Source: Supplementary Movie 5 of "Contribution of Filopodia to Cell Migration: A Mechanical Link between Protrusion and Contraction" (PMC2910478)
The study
The authors film living B16F1 mouse melanoma cells carrying pairs of fluorescently tagged actin-binding proteins, and ask how filopodia behave as the cells migrate. They use "filopodia" for all peripheral parallel actin bundles, whether inside the lamellipodium or projecting beyond it, and call them stationary or lateral according to whether they move sideways relative to the leading edge.

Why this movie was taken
It belongs to a set comparing cells with differently shaped lamellipodia; this cell represents those with a large, fan-shaped one. The cell is migrating on glass coated with 5 µg/ml laminin; no drug is mentioned. It expresses mCherry-T-plastin (red; an actin cross-linking protein used to show filopodia) and GFP-myosin II (green; a motor protein). Single merged panel, so overlap appears yellow. Widefield fluorescence, 100× oil objective, 46 frames at 30 s intervals; no clock or scale bar is printed.

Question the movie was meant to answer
Where is myosin II relative to the filopodia in this kind of cell, and what happens to the filopodia over time?

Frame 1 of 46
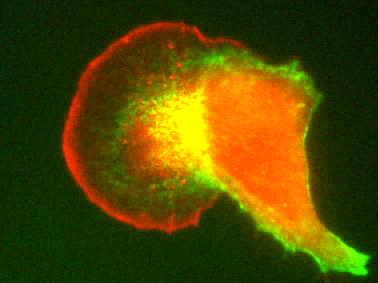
This B16F1 melanoma cell is polarised for migration, with a broad fan-shaped lamellipodium in front and a cell body narrowing to a tail behind. In such cells, actin polymerising at the front membrane pushes it forward while the network flows rearward. Filopodia are parallel bundles within or beyond that network, held together by cross-linkers such as T-plastin. Myosin II filaments further back pull on actin, drawing bundles together and retracting the rear. The experiment asks whether filopodia meet myosin II, and whether they stay put, slide sideways or disappear.

At this moment, T-plastin forms an almost continuous band along the fan's edge, marking dense cross-linked actin. The front arc is smooth, and the few evident filopodia are mostly short radial spikes on the flank nearest the tail, where the edge is jagged. Myosin II is largely missing from this band. It begins behind it as faint puncta and short streaks, probably filament assemblies in the lamella, and is enriched along the cell body's sides and at the tail, where contraction would be expected. Its densest zone lies just ahead of the cell body and far exceeds the signal over the body itself, so it probably marks real accumulation at the back of the lamella rather than thickness alone. T-plastin is also too bright there for overlap to prove binding. T-plastin dots behind the edge could be vesicles or small actin foci. Direction and speed of movement cannot yet be judged.

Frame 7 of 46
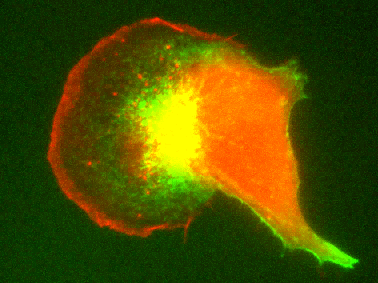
The cell is migrating fan-first, with protrusion balanced by retraction: over these three minutes the front advances while the cell body and tail follow by only slightly less, so the shape is largely kept. Actin assembly probably drives the front, while the myosin II that remains concentrated at the thinning tail is well placed to pull in the rear, although detachment there could contribute. The advancing edge becomes slightly angular, suggesting that protrusion varies locally.

Sharper focus from frame 3 makes the filopodia easier to follow. On the flank nearest the tail, one of two T-plastin spikes tilts over, lies along the edge at frame 5 and merges with it by frame 6, while the other persists and roughly keeps pace with the cell. On the opposite flank, a bundle lies almost along the edge, and its tip already slides toward the front about twice as fast as the edge itself advances, so this is a lateral filopodium. None of these contains obvious myosin II, which remains behind the front band as puncta and grows denser ahead of the cell body.

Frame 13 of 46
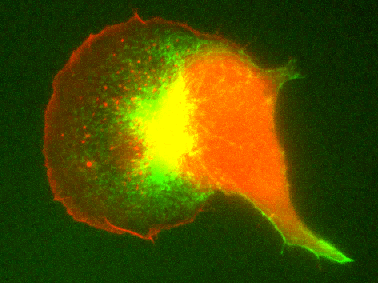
The cell's filopodia now behave mostly as lateral ones, and the cell body moves up behind a slower front. Over these three minutes the middle of the leading edge gains little ground, while the back of the cell body advances further, leaving its rear corner as a thin, myosin II-containing projection, which probably reflects contraction against a lingering adhesion. The fan's shoulders still advance, so it broadens.

On the flank away from the tail, the drifting edge-parallel bundle shortens and tilts into a projecting spike, whose tip travels toward the front faster than the cell advances before slowing. On the tail-side flank, the persistent spike swings its tip frontward in frames 8 and 9 and lies down along the margin by frame 10, so here folding into the edge is seen rather than inferred. Further along that flank, another bundle slides and elongates along the margin until it reaches a pointed corner, where a short radial spike stands.

The T-plastin band thins as the front becomes scalloped, suggesting less cross-linked actin or uneven protrusion. Myosin II puncta still stop behind the margin, so these bundles turn and drift without visible myosin II. It could still act through the network: in spread fibroblasts, inhibiting myosin II slows both rearward flow and lateral drift of bundles (PMC7296148).

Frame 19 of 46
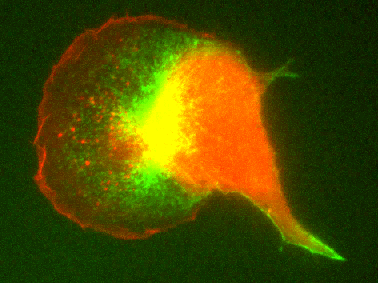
The cell is turning over its filopodia along the whole edge while front and cell body advance by similar amounts. The margin bundle pointing at the tail-side corner fades, and the radial spike at that corner tips over toward the tail at frame 17 and lies flat along the margin by frame 18, where it remains as a short bright segment. The spike on the opposite flank stops drifting, keeps pace with the cell and shrinks to a stub. None of these shows myosin II accumulating as it goes, so disassembly, loss of cross-linking or folding into the edge would fit better than a myosin-driven collapse at the bundle itself.

New filopodia form meanwhile. From frame 13, a bundle grows at the shoulder between the front and the flank away from the tail. It becomes several strands nearly parallel to the edge by frames 16 to 18, and its tip slides toward the cell body, closing on the stub while the cell moves the other way. In the central front, a short spike at frame 15 lengthens into an oblique T-plastin bundle whose tip runs along the edge, and another bundle forms beside it. They probably arise from local lamellipodial actin, well ahead of the myosin II puncta.

The myosin II-positive rear corner hardly moves and is drawn into thin retraction fibres, consistent with a lingering adhesion.

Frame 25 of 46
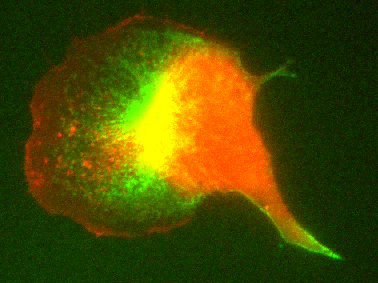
The front loses its oblique bundles and keeps protruding, as broad lobes rather than a smooth arc. The central bundles shorten and fade by about frame 22, one after its tip briefly projects, and T-plastin there becomes weaker and patchier. Local actin turnover, or loss of cross-linking as lobes push out separately, would explain this; bleaching or focus might add to the dimming. Myosin II puncta remain well behind, so again no bundle visibly meets the motor before disappearing.

On the flank away from the tail, the shoulder bundle reaches the old stub at frame 20 and the two can no longer be told apart, probably having merged. In other cells, drifting bundles whose tips touch do fuse (PMC7296148). The shared tip, a small spike, keeps drifting toward the cell body while the cell moves the other way, a clear lateral movement opposite to the earlier drift on this flank. It nears a region where myosin II lies closer to the edge, but shows no obvious overlap.

On the tail-side flank, the folded segment also slides and lengthens toward the tail, then dims into the margin by frame 25.

Front and cell body advance by similar amounts. The tail tip and the rear fibres barely move, probably still adherent, so the cell stretches away from them.

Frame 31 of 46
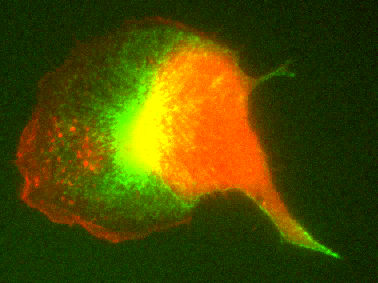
The cell shifts its protrusion toward the tail-side half of the fan: that part of the front advances while the neighbouring lobe toward the other flank stalls or draws back slightly. This probably reflects uneven actin assembly and may begin a turn. The dense myosin II zone ahead of the cell body also bulges forward on this side, but a gap from the edge remains.

New T-plastin bundles appear in the advancing lobe by frames 30 and 31, some oblique or nearly parallel to its edge, so the cell rebuilds filopodia where it protrudes; sharper focus may exaggerate their sudden appearance. On the tail-side flank, a bundle brightens along the margin around frames 27 and 28, then lengthens toward a pointed corner. Neither group visibly overlaps myosin II. The drifting spike on the opposite flank can no longer be distinguished, so its fate is unclear.

Several larger T-plastin dots stay nearly fixed relative to the glass as the cell advances, favouring substrate-anchored actin foci over mobile vesicles. The tail tip and rear fibres still lag.

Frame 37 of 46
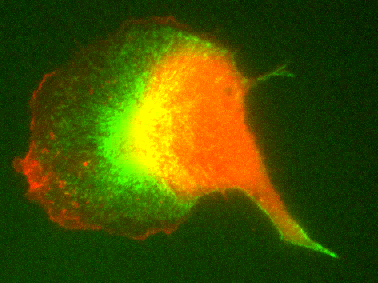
The cell's protrusion falters and becomes patchy: much of the front on either side of a small knob that had been advancing now draws back, while the knob itself holds its ground. The lobe toward the other flank, which had stalled, regains a little ground and a sharper T-plastin rim. T-plastin condenses around the knob from about frame 34 into a dense, wrinkled patch, merging what had been separate small bundles. The stalled lamellipodium is probably ruffling or folding back, though bundles being gathered together would look similar.

Behind it, the dense myosin II zone and, more slowly, the cell body keep moving forward, so the myosin-free margin narrows without closing. No myosin II accumulates in the patch, so motor-driven bundle collapse there is unsupported, but contraction further back could help draw in the edge.

On the tail-side flank, the margin-hugging bundle shifts toward the tail by frame 33, then fades into a scalloped edge, another lateral filopodium lost without visible myosin II. Most of the brighter T-plastin dots behind the front fade as well, while many faint ones remain and one bright dot stays fixed to the glass throughout, consistent with anchored foci of differing lifetimes. The tail tip still barely moves.

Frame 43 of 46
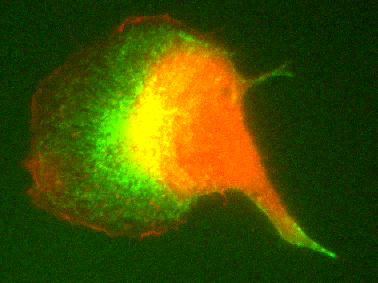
The cell has almost stopped advancing and is taking apart the stalled T-plastin patch. The knob withdraws toward the cell body, and the adjoining tail-side margin draws back and straightens, while the cell body and dense myosin II zone barely move. Here the myosin-free margin therefore narrows because the edge retreats, with rearward flow probably outpacing assembly. The patch loses its wrinkled ridges and becomes a dim, diffuse area rather than travelling inward as a compact bundle. No myosin II builds up in it, so a subsiding ruffle or local disassembly fits best, though focus may soften it.

The closest meeting of a filopodium with myosin II comes on the tail-side flank. A bundle lying along the margin at frame 38 turns inward at frame 39, its outer end still at the edge and its inner end pointing at T-plastin dots among the foremost myosin II puncta. By frames 40 and 41 its inner end is at about the front of those puncta, and by frame 42 it has faded. Myosin II does not clearly gather on it, so the bundle may have been pulled in and taken apart there, or simply carried back by flow. A short curved streak seen later among the puncta could be a remnant but cannot be traced to it.

The long-lived fixed dot disappears by frame 40. On the opposite flank, T-plastin strengthens along a small lobe, perhaps renewed assembly there.

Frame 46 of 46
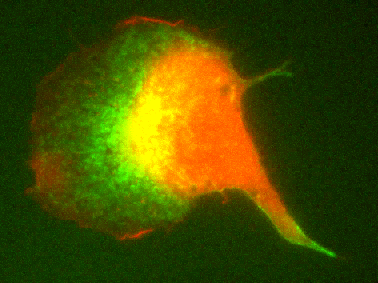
The cell ends the movie nearly stalled, still remodelling T-plastin bundles along its flanks. On the tail-side flank, the longer margin bundle fades from its place within about a minute. Its neighbour nearer the tail brightens and slides toward the front while the leading edge holds or retreats slightly, a clear lateral movement. On the opposite flank, the lobe's T-plastin band sharpens into a thin bundle and extends toward the cell body. Both probably reflect lamellipodial filaments being gathered and cross-linked, though changing focus could sharpen them.

Neither bundle shows myosin II overlap, although the motor lies only a short distance behind. The patch at the front stays diffuse without gaining myosin II, and the curved streak among the puncta breaks up and disappears.

Across this movie, then, filopodia mostly drift along the edge and fold, merge or fade there. Only one was seen turning inward to the front of the myosin II puncta before it vanished, and the motor did not clearly gather on it. Local disassembly or loss of cross-linking fits most losses best, but indirect pulling through the network remains possible.

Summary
The cell migrates by actin assembly in a fan-shaped lamellipodium, with contraction and detachment probably bringing up the rear. At 0 min (frame 1), T-plastin forms a near-continuous band at the edge, while myosin II lies behind it, densest just ahead of the cell body and also enriched along the body's sides and tail. From 0 to 6 min the front advances and the rear largely follows, though one rear corner becomes a thin tether. Flank filopodia drift, tilt and fold onto the margin. From 6 to 12 min a new bundle at the front shoulder slides toward the cell body and appears to merge with an older stub at 9.5 min (frame 20). Oblique bundles in the central front form at about 7–9 min and fade by 10.5 min. The T-plastin band weakens, and protrusion becomes lobed by 12 min, then favours the tail-side half at 12–15 min, where new bundles form. From about 16.5 min this front stalls and T-plastin condenses into a ruffle-like patch, which becomes diffuse by 21 min as the edge retreats. Meanwhile the dense myosin II zone moves forward until about 18 min. At 22.5 min the cell is nearly stalled, with bright T-plastin bundles on both flanks.

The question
This movie answers the question partly. Location is fairly clear: myosin II puncta stay behind the marginal filopodia, which show no consistent myosin II enrichment (frames 1, 13, 25, 37, 46), although widefield would miss sparse motors. In other cells filmed for this study, myosin II is plainly visible at the inner ends of peripheral bundles, so such contact can be seen when it happens. The gap narrows with time as puncta spread forward and the edge retreats. For fate, many filopodia move laterally (frames 3–13, 13–25, 43–46), in either direction along a flank. Most that could be followed fold onto the margin, merge or fade there (frames 5–10, 17–25, 31–37, 43–46), and one was lost from view. One margin bundle turned inward until its inner end was at about the front of the myosin II puncta, then faded within about 1.5 min (frames 39–42), so contact with myosin II before loss is possible but is not the usual course here. Local disassembly, loss of cross-linking and folding into the edge cannot be fully separated. Myosin II could still act through the network: in fibroblasts its inhibition slows both rearward flow and lateral bundle drift (PMC7296148).

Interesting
First, some T-plastin dots stay fixed to the glass as the cell advances over them; one keeps almost the same place from about frame 5 to frame 39, then is gone at frame 40. Most others cannot be followed for more than a minute. The fixed ones could be adhesion-linked or podosome-like actin foci. I am confident they are stationary but unsure what they are. TIRF with paxillin, cortactin and an endocytic marker would test this.

Second, the front stalls while the tail tip and rear fibres lag. Membrane or cortical tension from a stuck rear may oppose protrusion. The tail also thins to a sliver and holds far less myosin II in total, so it may have lost the pull needed to detach. This is only a coincidence in time, so confidence is low. Cutting the tail with a laser should restart the front if tension is to blame.

Third, T-plastin falls along the central front but is bright in flank bundles at frame 46. Filaments may be reorganised into bundles where protrusion slows. The pattern is clear, though bleaching and focus complicate it; the mechanism is a guess. Imaging an actin marker with T-plastin and an Arp2/3 subunit, with photobleaching recovery, would test it.

